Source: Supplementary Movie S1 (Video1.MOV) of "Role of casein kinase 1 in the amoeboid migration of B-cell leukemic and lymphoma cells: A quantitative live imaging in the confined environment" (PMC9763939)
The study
The authors inject human B-cell leukemia and lymphoma lines between the bottom of a dish and an agarose gel, film them live, track them, and test what inhibitors, chemokines and surface coating do to their behaviour.

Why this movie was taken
It is part of the basic description of four cell lines under confinement. The cells come from a chronic lymphocytic leukemia line. The movie legend says HG-3, but the main text cites Movie S1 for MEC-1, so the line is not certain. No inhibitor, chemokine or coating is mentioned. Single panel, bright-field, 40x objective, no fluorescent marker; grey levels show only optical contrast. One frame every 2 s for 80 frames; the printed clock (minutes:seconds, although labelled "sec") runs from 00:00 to 02:38. Many frames in the file are repeats. Scale bar 20 µm.

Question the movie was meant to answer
What shapes do these cells take under agarose, how do the shapes change over time, and do the cells change position or contact one another?

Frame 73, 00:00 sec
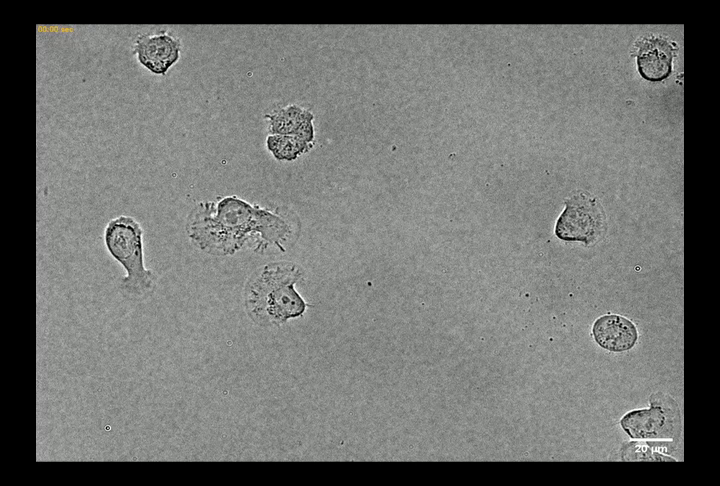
These are human B cells from a chronic lymphocytic leukemia line, HG-3 according to the movie's own title card, squeezed between the dish and an agarose gel. B cells normally travel through crowded tissue by amoeboid migration. From other work, actin polymerisation pushes out a thin leading edge, myosin II contraction pulls in the rear, and confinement supplies traction even where adhesion is weak. With no treatment mentioned, this movie probes baseline behaviour: which shapes the cells adopt, how fast they remodel, and whether they travel or touch.

The population is already mixed. Several cells look polarised: the cell beside the left margin has a rounded, nucleus-containing body that narrows to a neck and ends in a faint thin fan, and the cell below the central one spreads a broad lamella on one side, with its nucleus in a compact, smooth-edged body opposite. The central cell extends sheets in two opposing directions, so it has probably not settled on a single front. Short dark ridges and spikes in these sheets are probably actin-based ruffles or filopodia. By contrast, one oval cell has no obvious protrusion, and two cell bodies above the center abut along a straight boundary, either neighbours in contact or recent daughters. Two more cells, each with a smooth rounded rear, are cut off by the upper edge of the field. A single frame cannot show which polarised cells are moving, or which end leads.

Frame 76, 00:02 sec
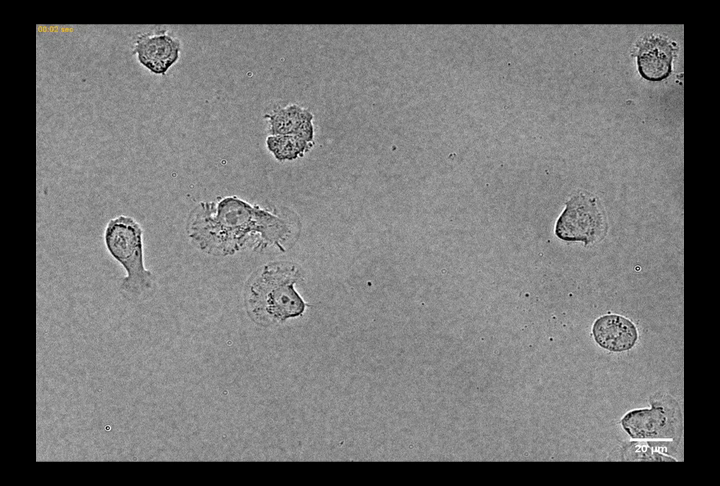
No cell visibly travels or changes its overall form in these 2 s. Cell bodies, the smooth rear contours, the necked cell beside the left margin and the straight boundary between the two abutting cells all hold their place. That doesn't mean they are stationary: lymphocytes in other systems crawl at roughly 5-15 µm per minute, only a few tenths of a micrometre in this interval, which is about the limit of what can be resolved here.

The only hints of change are at the thin margins. The outer rim of the lamella on the polarised cell at right looks slightly smoother and perhaps a fraction of a micrometre further out, while its thick, dark-edged opposite side stays put. Actin turnover in a lamella could do this within seconds, but a single step this small can't be told from flicker. The oval cell keeps its smooth outline and puts out no protrusion.

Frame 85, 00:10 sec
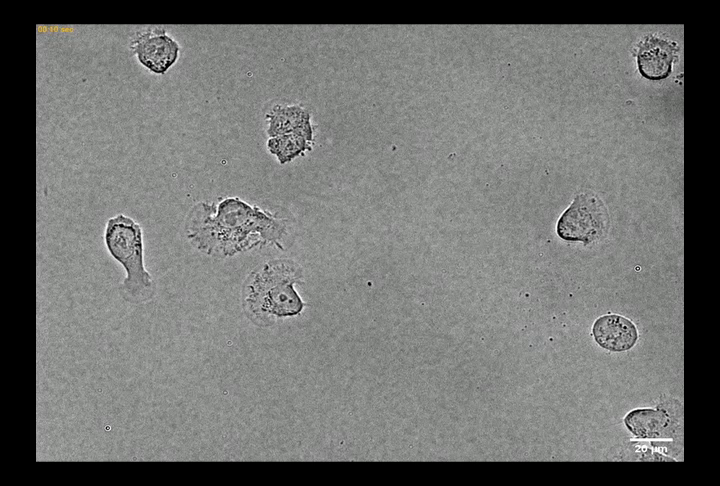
Polarised cells are now visibly crawling, and this settles which end leads: the thin lamella is the front. In the cell below the central one, the lamella's rim advances about 1-1.5 µm, while the nucleus follows by 1.3 µm and a thin trailing spike, probably a retraction fibre, shortens. Near the scale bar, the smooth rear moves in by a similar amount in the opposite direction. That is roughly 8-10 µm/min, lymphocyte-like. The differing headings argue against a shared drift. Front actin assembly and myosin-driven rear contraction are probably coupled here, though neither is labelled. The right-hand cell also advances its veil, but its body shifts only about 0.5 µm, so it is slower.

The necked cell instead pushes its fan out by about 1-2 µm and fills it into a rounded rim, while its nucleus does not move, so extension and body transport can be uncoupled. The central cell gains slightly on one side while its opposite sheet draws back a little, perhaps the two fronts competing. In the abutting pair, the lower partner becomes more pointed but contact persists. The oval cell remains inactive.

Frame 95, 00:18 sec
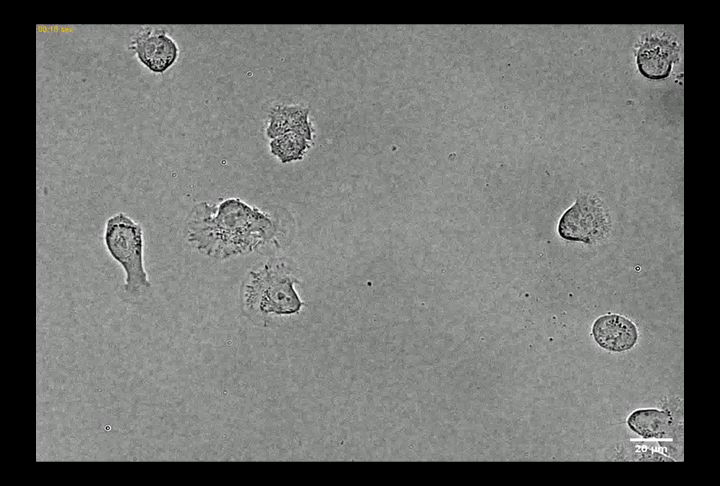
The polarised cells keep crawling at a lymphocyte-like pace, and direction stays stable in each. In the cell below the central one, the nucleus and rear corner move about 1-1.3 µm behind the lamella. Near the scale bar, the smooth rear advances about 1.5-2 µm and leaves fine threads, probably retraction fibres, so adhesion is not wholly absent.

The necked cell changes mode: its thin fan stops gaining ground and fades, while denser cytoplasm in the neck pushes about 2 µm into it. The nucleus and rounded far end stay put, so the front is being filled before the body is hauled along. Pressure-driven flow or actin remodelling could both do this.

In the central cell, the sheet that had been drawing back pulls in its long spikes, leaving mainly the faint rounded veil that already surrounded them, perhaps as actin bundles there disassemble. The veil itself persists and polarity remains unresolved. The lower abutting cell rounds up again, deepening the notch at the contact without separating, so its earlier pointed form was transient. The oval cell stays inactive.

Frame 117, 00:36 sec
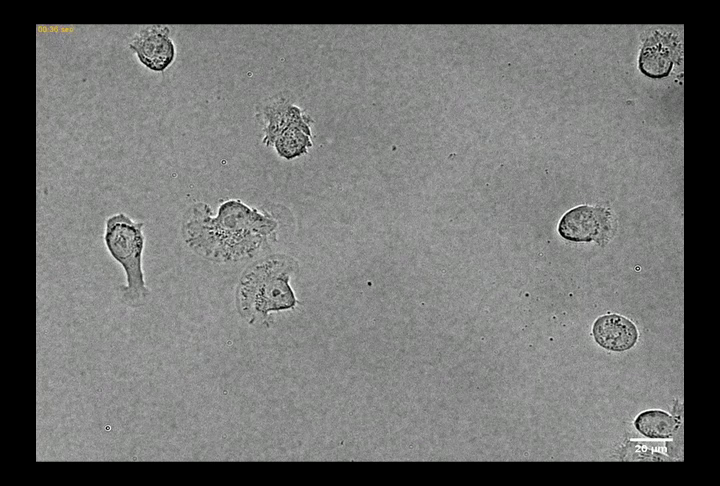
The upper member of the abutting pair now spreads a thin, ragged lamella away from the contact, advancing about 4 µm. The lower body rounds up and draws after it by 1-2 µm, while the straight boundary blurs. I earlier treated this as two cells; it could instead be one cell sorting itself into a front sheet and a nucleus-bearing rear, or two overlapping. Bright-field can't decide.

The cell below the central one keeps its heading, its nucleus moving 2.7 µm (about 9 µm/min), as its lamella broadens into a smooth crescent, probably a continuous branched-actin front. It now lies very close to the central cell, whose own sheet grows while its nucleus creeps only about 0.5 µm.

Front and rear need not move together. The right-hand cell pushes forward about 2-3 µm with its rear fixed while one flank pulls in, so it elongates; near the scale bar, the rear advances about 3.5 µm and its threads become hard to see, consistent with adhesion release. The necked cell rebuilds its faded fan, again without carrying its nucleus. The oval cell remains inactive.

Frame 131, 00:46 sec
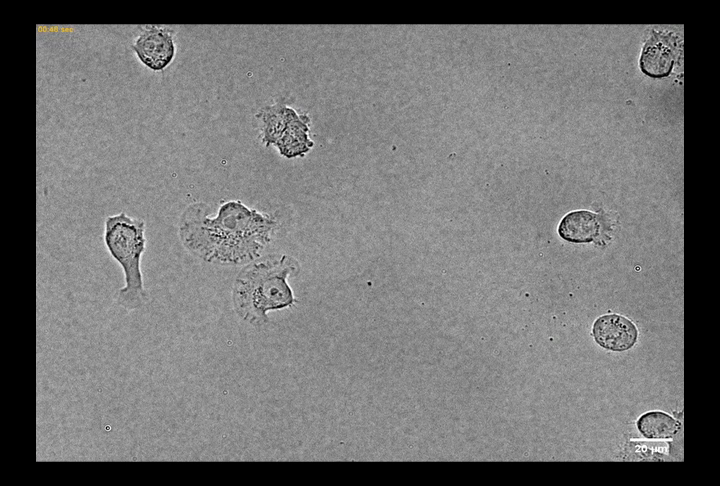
The central cell, undecided until now, is probably settling on one front. Its broad sheet advances another 1-1.5 µm along a continuous curved rim while the opposite sheet fades and loses its distinct outline, though the nucleus still hardly moves. One front outcompeting another is common in crawling leukocytes, through limited actin regulators or membrane tension, but neither can be seen here. Its rim now meets or nearly meets the lamella of the cell below, and neither front visibly recoils. That neighbour gains about 2 µm at its front and 1 µm at its nucleus, and dark radial ridges appear in the lobe nearest the contact, perhaps ruffles or actin bundles.

The right-hand cell stalls: its smooth front breaks into a spiky fringe and its body becomes more compact, with the rear fixed, so the earlier elongation did not lead to transport. In the abutting pair, the ragged sheet partly withdraws and small knobs, possibly blebs, appear on the lower body. Near the scale bar, the rear keeps its pace; the oval cell remains inactive.

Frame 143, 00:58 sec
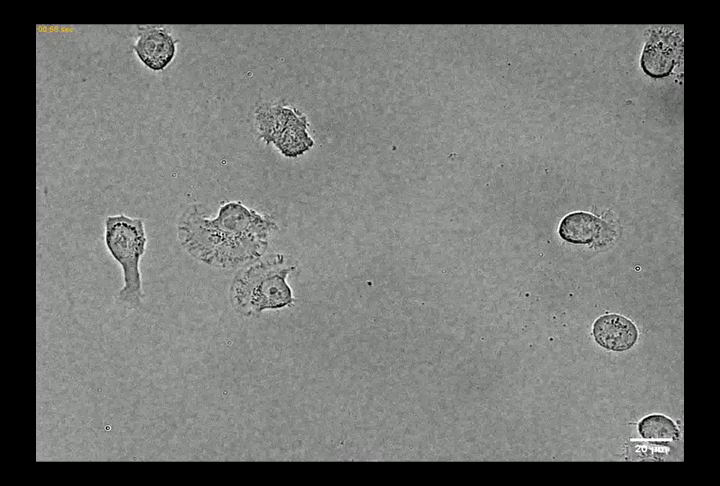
The central cell now looks committed to one front: its opposite sheet has withdrawn to a short spiky margin, while the broad lamella gains another 1-1.5 µm. The nucleus still barely moves, so choosing a front precedes hauling the body. The cell below also advances about 1.5-2 µm at its rim, its nucleus follows by less than 1 µm, and its trailing lower lobe retracts by several micrometres, narrowing the crescent. The two lamellae remain in contact or very close, and neither visibly recoils; slight overlap is possible.

The right-hand cell's stall was brief. A thin, rounded veil spreads around and just beyond its spikes, with the rear moving only about 0.5 µm. Branched actin probably fills the gaps between bundles, so the spiky fringe was a passing state of the front.

The necked cell's fan thins again as its far end pulls in slightly. In the abutting pair, the ragged sheet re-extends and the lower knobs shrink, as blebs can. Near the scale bar, the rear advances about 2 µm; the oval cell stays inactive.

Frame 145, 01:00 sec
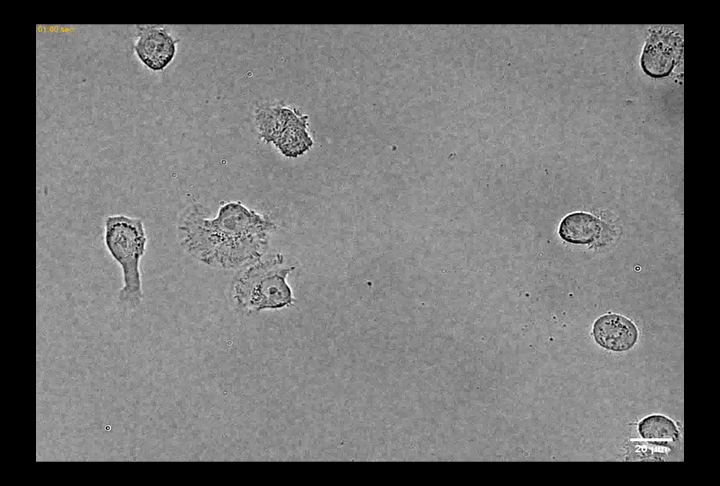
Over these 2 s the cells hold their polarity and none visibly travels, as expected when crawling at 7-10 µm/min would carry a cell only about 0.3 µm. The right-hand cell keeps its smooth rear and nucleus-bearing body in place, and the outer rim of its veil gains no clear ground. Within that veil, a small rounded lobe beside the body looks slightly better outlined while the broader sheet looks fainter. This could be local actin remodelling or a slight change in how the thin sheet lies against the dish or gel, but the fine contrast changes across the whole image, so I would not count it as a new protrusion or a retraction.

The central cell and its neighbour below stay in contact or very close, still with no recoil, and their apparently fainter rims are not evidence of withdrawal. The necked cell, the abutting pair and the inactive oval cell keep their forms.

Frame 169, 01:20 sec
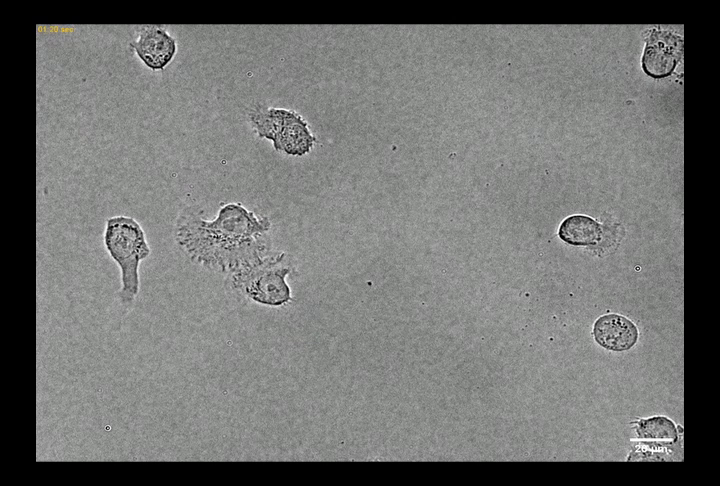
The cell below the central one is now catching up with itself: its trailing edge and nucleus move forward by about 1-1.5 µm, and the last of its lower lobe retracts, while its leading rim gains little, so the cell becomes more compact. Myosin-driven contraction probably continues at the rear while the front stalls. Its nucleus has also slowed to about 4 µm/min, roughly half its earlier pace. That may reflect crowding, because the central cell's lamella advances another 1-2 µm and the two sheets now touch or overlap. Neither collapses, which argues against strong contact repulsion here.

The central cell strengthens its polarity: radial ridges, probably ruffles or actin bundles, line the advancing rim, and the opposite margin shrinks by about 3 µm. Its nucleus creeps by less than 0.5 µm.

The necked cell pushes a small blunt protrusion from the side of its body while its squared far end rounds off, so cortical activity isn't confined to its fan. The abutting pair's ragged sheet extends about 3 µm or more. The right-hand cell's veil gains about 2 µm with its rear fixed. Near the scale bar, the rear stops advancing: its rounded outline becomes angular and carries short spikes, either tethering fibres or its first protrusions on that side. The oval cell remains inactive.

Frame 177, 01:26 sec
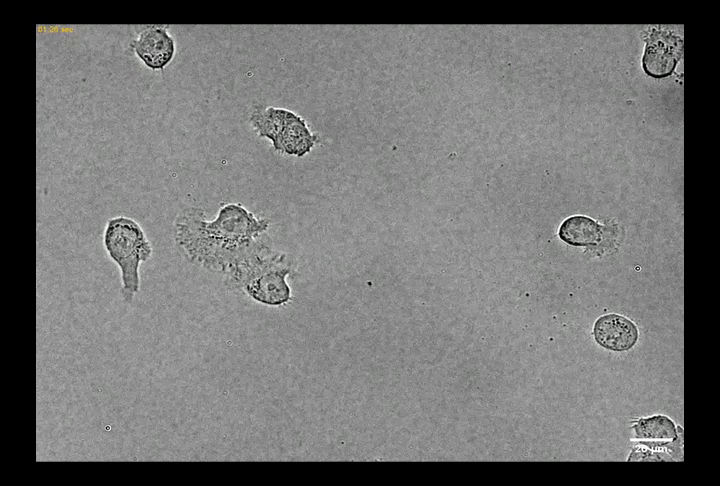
The necked cell is turning its side protrusion into a second active edge. Over these 6 s the simple wedge on its flank gains only about 1 µm but becomes a ragged lobe with dark ridges, more like actin-driven ruffling than a smooth, pressure-inflated bleb. The fan at the neck's end stays narrow and faint, and the nucleus stays put, so the cell is probably testing a new site without yet giving up its old front.

The cell below the central one pauses: its nucleus and rear make no clear headway, so the catching-up seen earlier was brief. Its contact-side lobe is harder to separate from the central cell's lamella, whose rim beside it fills out slightly. Overlap would explain this, and neither cell recoils.

In the abutting pair, the ragged sheet's tip draws back by 1-2 µm and looks fuller, another turn of extension and withdrawal. The right-hand cell's veil becomes spikier without clear gain; its rear and the oval cell remain unchanged.

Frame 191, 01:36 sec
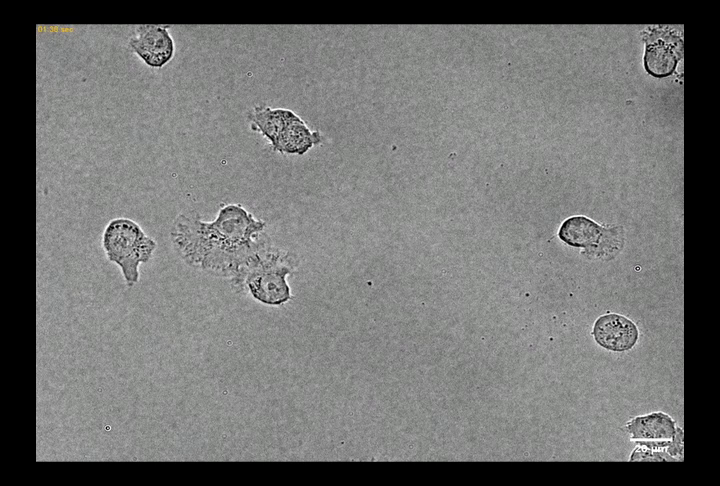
The necked cell is repolarising: it gives up its old front while the flank lobe takes over. The faint fan at the neck's end disappears first, then the neck shortens steadily, drawing back about 6-7 µm in all, while the ridged lobe grows by about 2 µm. The body's opposite corner also begins to bulge outward, slightly and without a clear sheet yet. Its nucleus doesn't move, so this is a change of front, not yet a change of position. Actin support has probably been lost at the neck, letting cortical contraction pull it in; the changes may be linked through membrane tension, which in neutrophils suppresses competing fronts [PMC4900667].

The central cell's lamella gains 1-2 µm as its opposite margin shortens slightly, whereas its contacting neighbour stays stalled. In the abutting pair, the boundary between two rounded bodies is clear again, favouring two cells, and now lies oblique, so the pair has turned. A small knob, possibly a bleb, grows at one end. The right-hand cell's spikes give way to a smoother veil. Near the scale bar, the supposed rear swells outward by 2-3 µm, so its earlier direction isn't fixed.

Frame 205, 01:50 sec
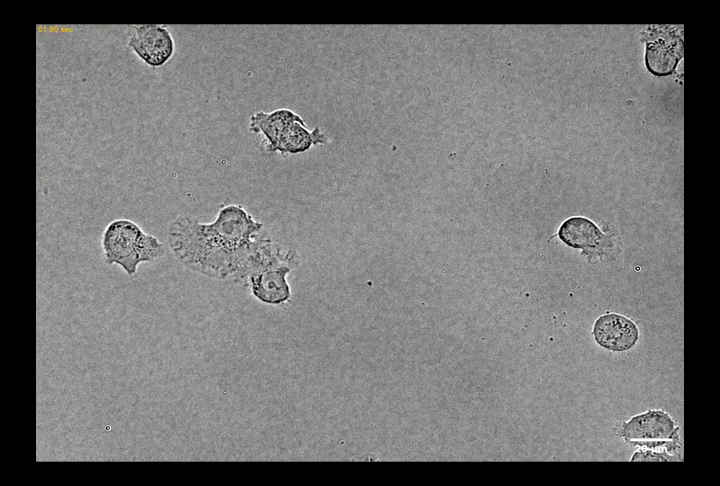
The necked cell continues to repolarise: over 12 s its old neck shortens steadily by about another 5 µm into a blunt triangular stub, while the flank lobe grows about 4 µm and becomes the dominant front. Cortical contraction probably draws in the old process as actin assembly is concentrated at the flank. It isn't confined there: the opposite corner of the body pushes out a further 1-2 µm. The nucleus still doesn't move. The new front now approaches the central cell's advancing lamella, and their gap has narrowed from roughly 8 to 2-3 µm.

The central cell gains about 1 µm. Its neighbour's nucleus creeps only about 0.7 µm as its body narrows and its side lobe fades, consistent with retraction or overlap.

In the abutting pair, the end knob extends 2-3 µm into a ragged, forked protrusion, so it is less like a simple bleb and probably actin-supported; a cleft opens between the bodies without separating them. The right-hand cell's veil breaks into spikes again with its rear fixed. Near the scale bar, the former rear pushes out another 2-3 µm as a spiky margin, strengthening the case for reversal. The oval cell remains inactive.

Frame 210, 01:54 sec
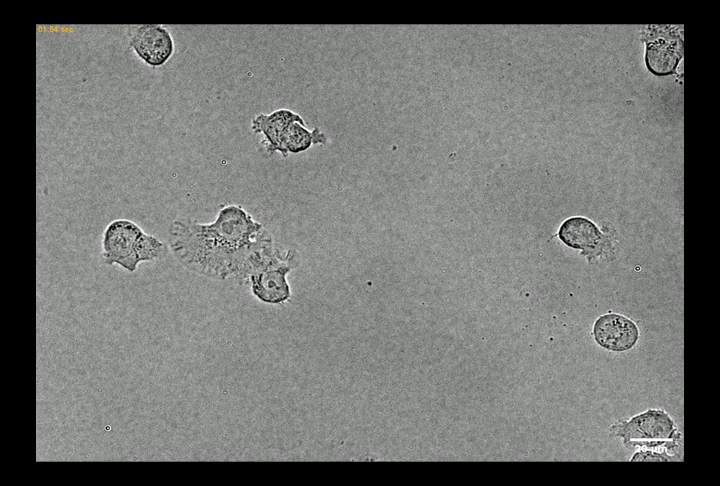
The cell near the scale bar now behaves like one that has reversed. In only 4 s, the ragged margin at its former rear pushes out another 3-4 µm, while the opposite upper edge draws in by about 1 µm. Such fast, spiky outgrowth suggests local actin assembly with contractility relaxed on that side, rather than simple rear swelling, but its body has yet to follow.

The necked cell keeps drawing in its old neck, by another 1.5-2 µm, with its nucleus still in place. Its new flank lobe doesn't clearly gain ground; it sharpens from a blunt edge to a point, still about 2-3 µm from the central cell's front, so no contact yet.

The central cell's leading rim also holds. A faint rounded veil becomes visible around the spikes between its nucleus and its lower neighbour, perhaps renewed spreading on its supposedly retired side, or the neighbour's overlapping sheet. In the abutting pair, the ragged sheet withdraws about 1-1.5 µm while the forked protrusion persists. The oval cell remains inactive.

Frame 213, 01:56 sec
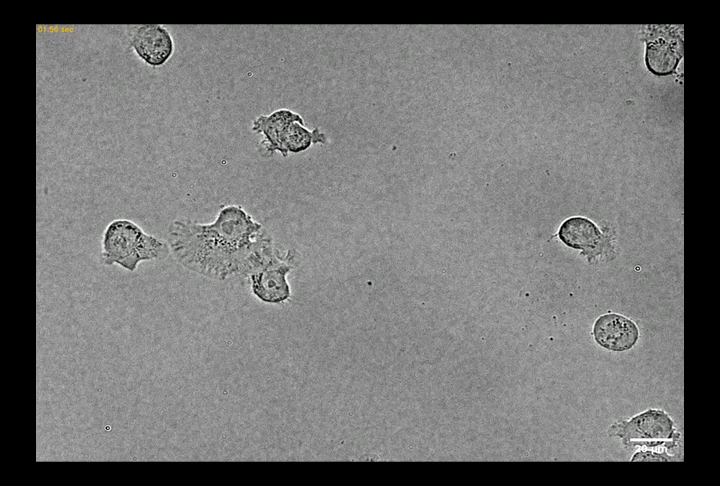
The necked cell's new front is now almost at the central cell's lamella. In 2 s a thin, faint veil appears around and beyond the pointed flank lobe, adding roughly 1.5-2 µm, while its nucleus and blunt old neck hold still. Branched actin is probably filling in around the spikes, as in the right-hand cell earlier, although part of this sheet may simply have become easier to see. The central cell's facing rim looks smoother but gains no clear ground, so the remaining gap, about 1 µm, is closed mainly from the necked cell's side. Contact can't yet be confirmed, and neither front recoils.

A similar faint veil may surround the spikes on the lower neighbour's free side, a weak hint that its stalled front is spreading again; its nucleus and rear don't move. The reversing cell near the scale bar extends its ragged margin by perhaps another 1 µm. The abutting pair, with its open cleft and forked protrusion, and the inactive oval cell show no clear change.

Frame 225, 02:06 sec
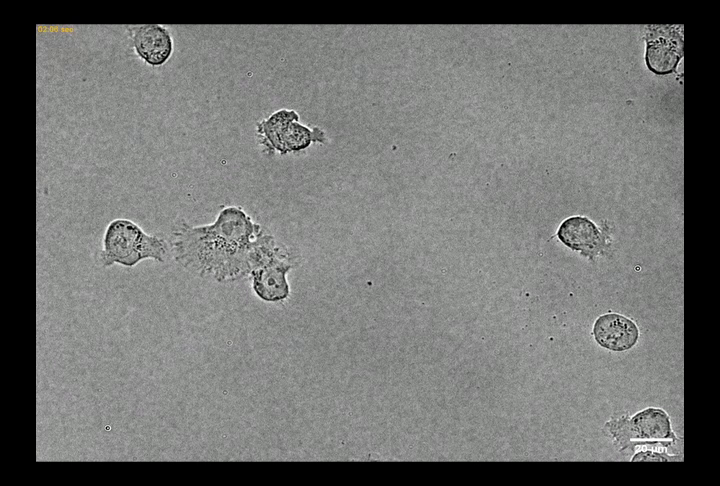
The reversing cell near the scale bar is rebuilding a front-rear axis. Its ragged margin advances further and spreads into a thin sheet, while thicker cytoplasm rounds up around the nucleus behind a clear boundary. The body now begins to follow, by about 1.5 µm, with the new rear edge drawing in as much. This probably reflects actin assembly in the sheet and cortical contraction around the body.

The necked cell's old neck retracts by another 2 µm or so and is nearly absorbed into the body's edge, while the opposite corner of the body spreads a thin lobe by about 3 µm. The cell is therefore protruding in two opposing directions. Its larger lobe flares into a blunt, spiky end, and the central cell's facing rim also turns spiky and draws back about 2 µm. The visible gap widens to roughly 3 µm, although thin margins may have touched or lost visibility, so ordinary front cycling and a contact response are both possible.

The lower neighbour's nucleus picks up again, moving 0.8 µm (about 5 µm/min) toward the central cell's flank. In the abutting pair, the ragged sheet withdraws about 2 µm and the flap over the cleft shortens, leaving a shallower notch. The right-hand cell's veil also shrinks by 1-2 µm. The oval cell remains inactive.

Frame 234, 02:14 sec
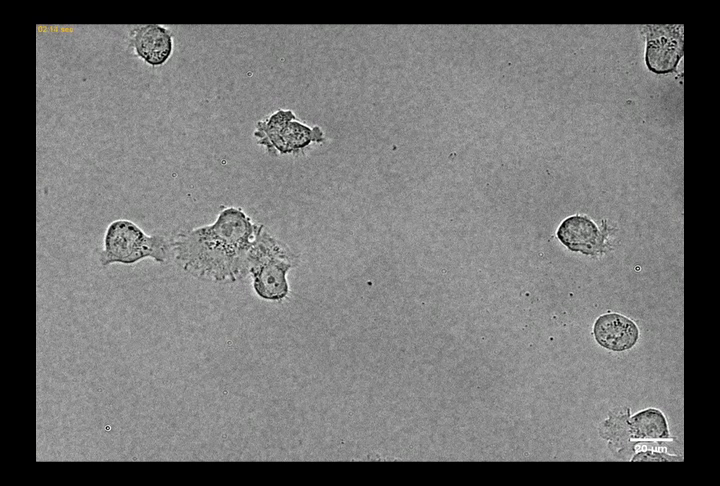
The cell near the scale bar is turning its reversal into transport. Its new front gains roughly another 3 µm, and its former leading edge, now the rear, draws in by about 2 µm. The nucleus-bearing body shifts about 1.7 µm and rounds up behind a straighter boundary with the thin sheet. Contraction of the new rear cortex is probably pushing the body after the actin-rich front, so front and rear have swapped roles, with the front turning first and the body following.

The right-hand cell loses the fine thread at its rear, probably a released retraction fibre, but its body stays put while its front breaks into longer spikes.

The lower neighbour's nucleus keeps advancing by 0.9 µm (about 7 µm/min), while its free edge fills in between its spikes without clear outward gain. In the abutting pair, the ragged side re-extends about 1-1.5 µm while the forked protrusion compacts into a knob. The necked cell's last stub of neck flattens into the body's edge, leaving the lobe and the opposite corner fan as its only protrusions. The gap to the central cell stays near 3 µm because both facing edges shift slightly toward the central cell. The oval cell remains inactive.

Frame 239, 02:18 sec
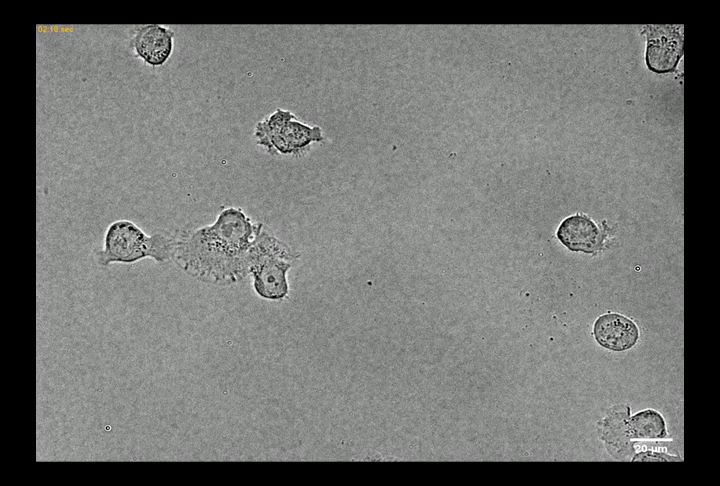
The necked cell's front is refilling, probably as branched actin fills the spaces between bundles: its larger lobe replaces a blunt, spiky end with a fuller, fainter veil, gaining about 1-2 µm, while its nucleus stays put. The gap to the central cell closes to about 1 µm or less, so contact is possible but unresolved. It closes mainly from the necked cell's side. A smooth curve becomes easier to see around part of the central cell's margin, but the spikes facing the lobe don't clearly re-extend after their earlier retreat. With its old neck now absorbed, the necked cell also keeps a small fan at the opposite corner of its body, so two fronts coexist.

The reversed cell near the scale bar continues its new course: its sheet rounds out and gains about 1-1.5 µm, and its rear and body move in by about 1 µm. The lower neighbour's nucleus advances steadily, by 0.4 µm in these 4 s (about 6 µm/min), as its rear spikes shorten. In the abutting pair, the notch becomes shallower and the boundary less distinct, so overlap is possible. The right-hand cell's spikes shorten slightly; the oval cell remains inactive.

